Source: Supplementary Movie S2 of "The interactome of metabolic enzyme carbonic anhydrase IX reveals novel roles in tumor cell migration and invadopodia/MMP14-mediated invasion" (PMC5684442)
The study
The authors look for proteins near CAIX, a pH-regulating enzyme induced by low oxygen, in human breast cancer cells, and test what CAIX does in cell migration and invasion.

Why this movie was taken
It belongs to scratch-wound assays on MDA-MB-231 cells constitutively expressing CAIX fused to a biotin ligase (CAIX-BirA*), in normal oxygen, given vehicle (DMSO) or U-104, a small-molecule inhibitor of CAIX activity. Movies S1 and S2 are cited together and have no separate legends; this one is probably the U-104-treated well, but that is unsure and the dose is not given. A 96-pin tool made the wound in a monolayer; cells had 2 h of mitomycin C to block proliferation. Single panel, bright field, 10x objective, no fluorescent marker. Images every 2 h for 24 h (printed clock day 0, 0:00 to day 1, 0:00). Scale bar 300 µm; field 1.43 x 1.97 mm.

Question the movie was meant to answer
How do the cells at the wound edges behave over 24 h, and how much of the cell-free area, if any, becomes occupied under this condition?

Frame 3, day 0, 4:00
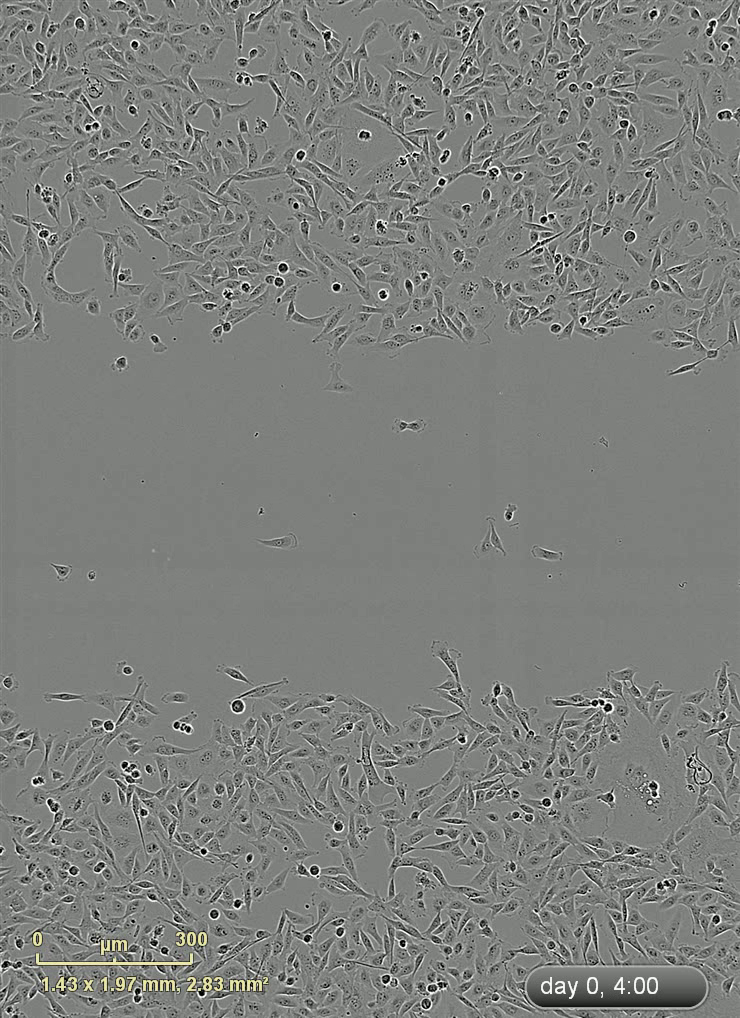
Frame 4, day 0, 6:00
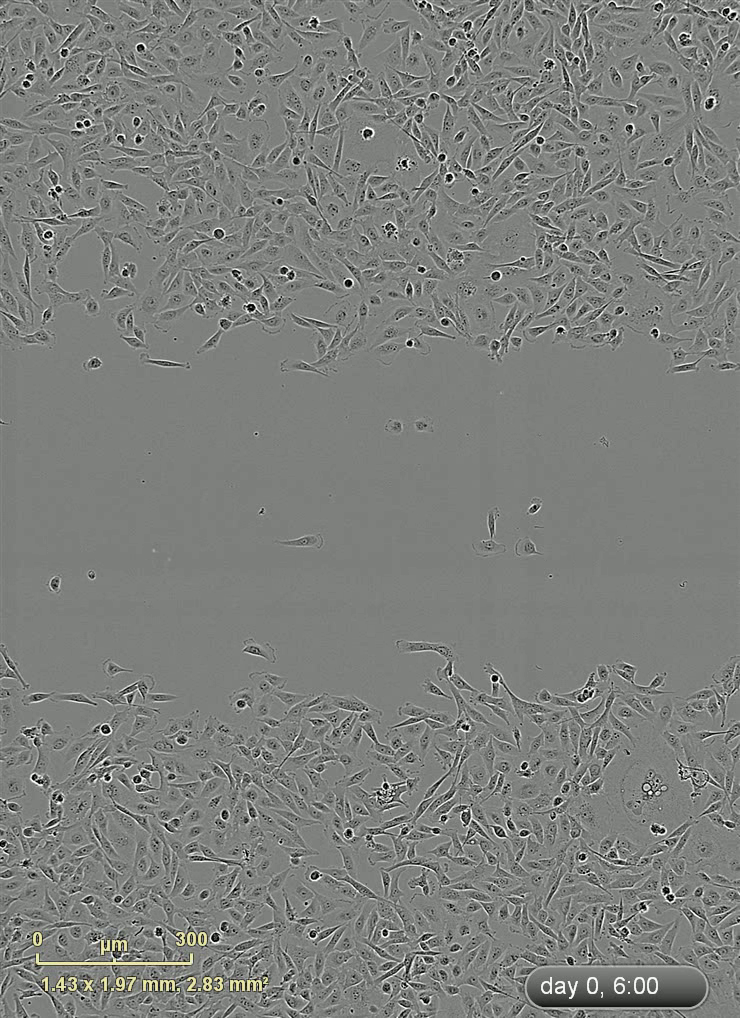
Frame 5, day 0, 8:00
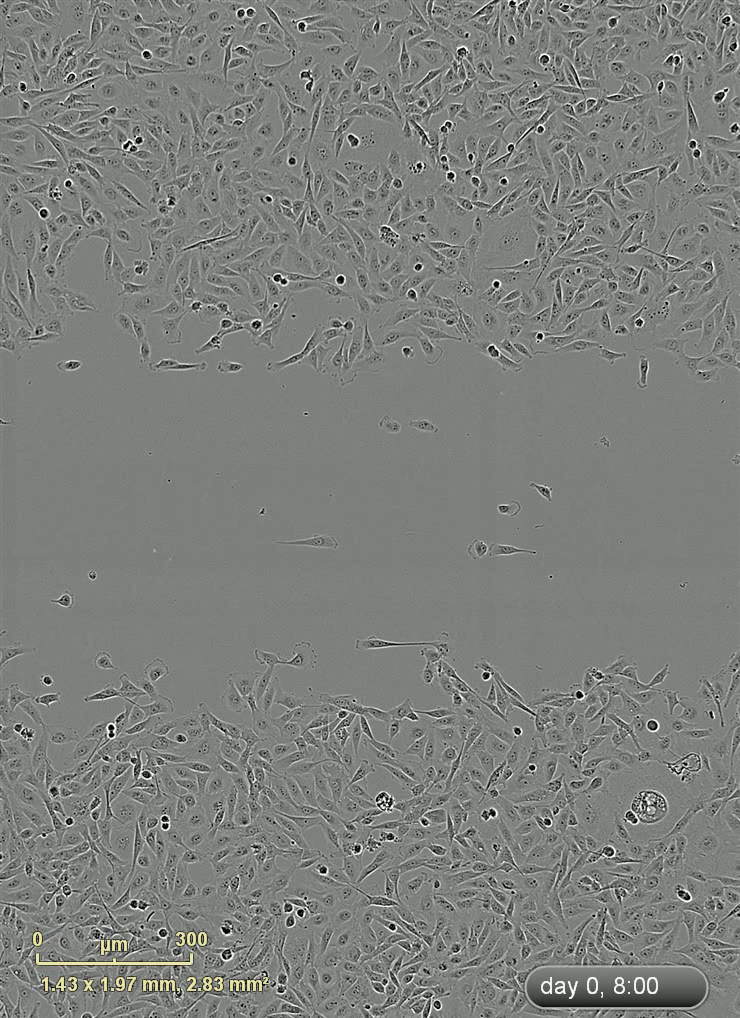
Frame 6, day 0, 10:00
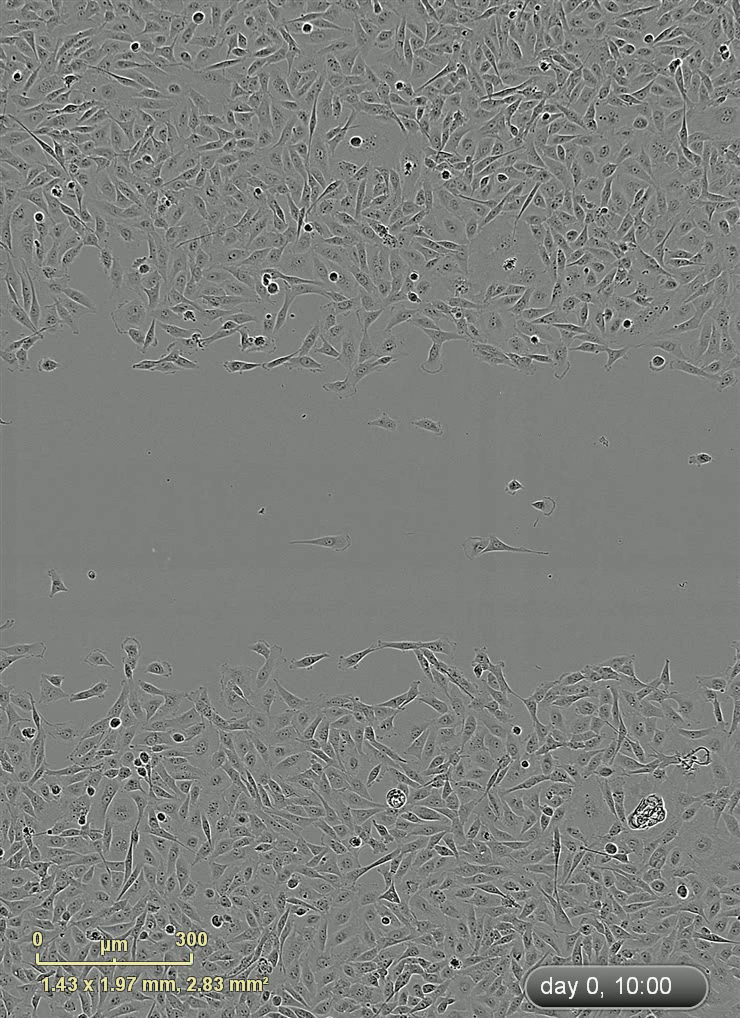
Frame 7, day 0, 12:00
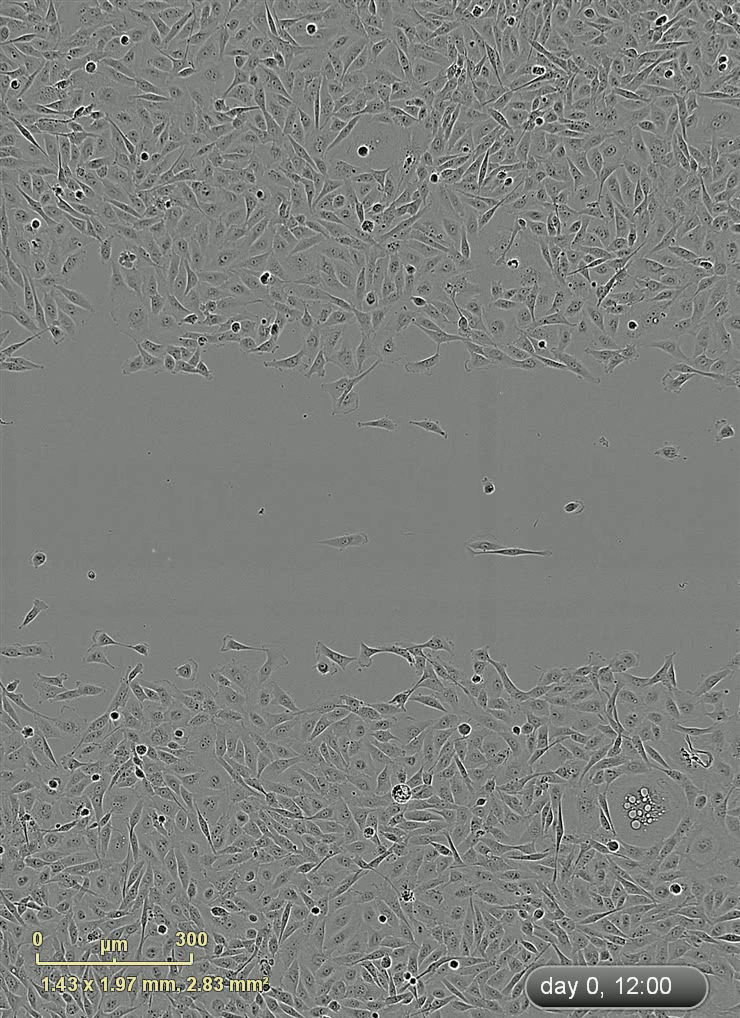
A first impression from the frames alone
Cells align and move along the wound axis even without neighbours, suggesting the scratch left directional cues. Seen: many spread stranded cells lie parallel to the wound from 4:00 to 18:00 and move both ways along it, while few cross it before about 20:00. Edge cells at both margins adopt the same axis. Established: cells follow grooves and aligned matrix in either direction (contact guidance), and a mechanical scratch can score plastic or strip and align matrix. Inference: a substrate imprint could explain both isolated cells and edge chains. Neighbour contacts cannot explain the isolated cells. If so, part of the slow closure may be sideways guidance rather than CAIX inhibition. No groove is visible.

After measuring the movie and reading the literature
Stranded cells in scratch mostly move lengthwise
In one scratch wound, very probably drug-treated, eight of nine followed cells in the bare strip ended displaced mainly along the strip, in both directions, but they come from only about seven independent starts, the cause was not tested, and the bias does not explain why the wound stayed open.

What could not be tested comes first. No movie here shows the wound floor, so a track left by the tool is neither seen nor excluded; compression has replaced S2's fine background with blocks. The only control, S1, showed no lengthwise motion (0.05, 13 steps), but with so few steps the difference from S2 is not secure (p=0.098).

What is seen: when a pin tool clears a strip through a cell layer, a few cells stay behind, and others wander in. In Movie S2, eight of nine followed gap cells ended displaced mainly along the strip, some one way and some the other; one ran 257 µm with almost no sideways change. Joining related cells leaves seven independent families, six of which move more along than across. Rotating whole families at random gives p=0.026 pooled and 0.0025 per family; for cells already present at the start, 0.072 and 0.010. Elongated gap objects also lie lengthwise, 70% within 30° of the axis, though these are repeat views of about ten cells and the bias weakens after 20:00. One founder moved mainly across the strip, and cells near the centre twice stood upright.

Cause is inference. A tool track would explain bidirectional motion, the bias in round cells, and four of five stranded spots lying in line at time zero. Grooves parallel to the scratch have been measured for other tools, and this cell line aligns on nanotexture. Chance among few persistent cells, and contact between sisters and neighbours, are together more likely.

Edge cells are a separate matter. They align along the margin in both movies, mostly in the outer layers, and at least as strongly in S1, where the wound closes. Free-edge alignment is the simplest reading, but a test on steep edge segments was indecisive in S2 and leaned against it in S1. Since the closing well aligns at least as well, sideways guidance is not supported as the reason for slow closure; S2's cell-free area fell only from about 1.10 to 0.66 mm².

The paper's passages and Figure 3 measure closed area, not direction. The 75 µM panel matches S2. Stray cells in the WT, 10, 25 and 50 µM wells lie at mixed angles by eye, which speaks mildly against a general tool effect.

Verdict: a modest axial bias in one well, cause undecided.

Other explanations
CHANCE WITH FEW PERSISTENT CELLS (about 40%). For: seven families in one well, a pattern chosen post hoc, pooled p 0.026-0.072 when related cells are joined. Against: per-family p 0.0025-0.010.

SISTER AND NEIGHBOUR CONTACT (about 20% as main cause). For: B and C come from one cell splitting along the axis at 4:00; a central pair lie together along the axis until 16:00. Against: cell A has no neighbour in contact from 0:00 to 20:00 by eye and still moves along the axis.

SOLUBLE OR REPULSIVE CUE FROM BOTH MARGINS (about 10%). For: symmetric strip geometry. Against: cell I crosses; not testable here.

STAGE DRIFT (<2%): shifts ≤1.8 px per frame against runs of about 120-135 px in opposite directions.

BACKGROUND LINES AS GROOVES (unlikely): a vertical band near x=488 appears in both movies; differences are about 2 grey levels, more like optical or codec marks.

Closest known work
Nearest: PMC6718675 (opened at passages). Atomic force microscopy after pipette and magnetic scratching found relief rising from 40 nm to 160 and 250 nm, with grooves parallel to the scratch; closure was comparable between scratch methods. Same: the proposed cause. Differs: other tools, no stranded-cell direction in the passages read, and grooves judged no impediment to migration. What is left as new: only the lengthwise motion of stranded cells in one well, with the link to a groove untested.

PMC6226003 (opened at passages): MDA-MB-231 align and elongate on nanotexture; engineered surfaces, no scratch.
PMC5997297 (opened at passages): MDA-MB-231 contact guidance in 10 µm channels and aligned collagen; no scratch.
PMC6587234 (opened at passages): insert versus tip scratch; no axial guidance in the passages read.
PMC5739469, PMC12731330 (not opened, abstract openings only): a barrier tested on a fibronectin coat; matrix damage listed as a scratch limitation.

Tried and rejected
Texture search in the time-median gap: finds S1's diagonal texture, but S2 is flattened by codec blocks, so its negative has no weight. S1 texture as a guide for its cells: mean sin2θ -0.23 (down-right positive, n=37), a mild lean in the texture's direction, too few cells. The sin2 values of a check have the opposite sign because the library angle runs the other way; cos2 is unaffected. Local edge against wound axis: indecisive or against. Automatic-link p of 0.0 for S2 assumes independent steps and overstates the evidence; whole-family rotation replaced it. S1 as a clean negative: rejected, underpowered. Slow closure caused by sideways guidance: unsupported.

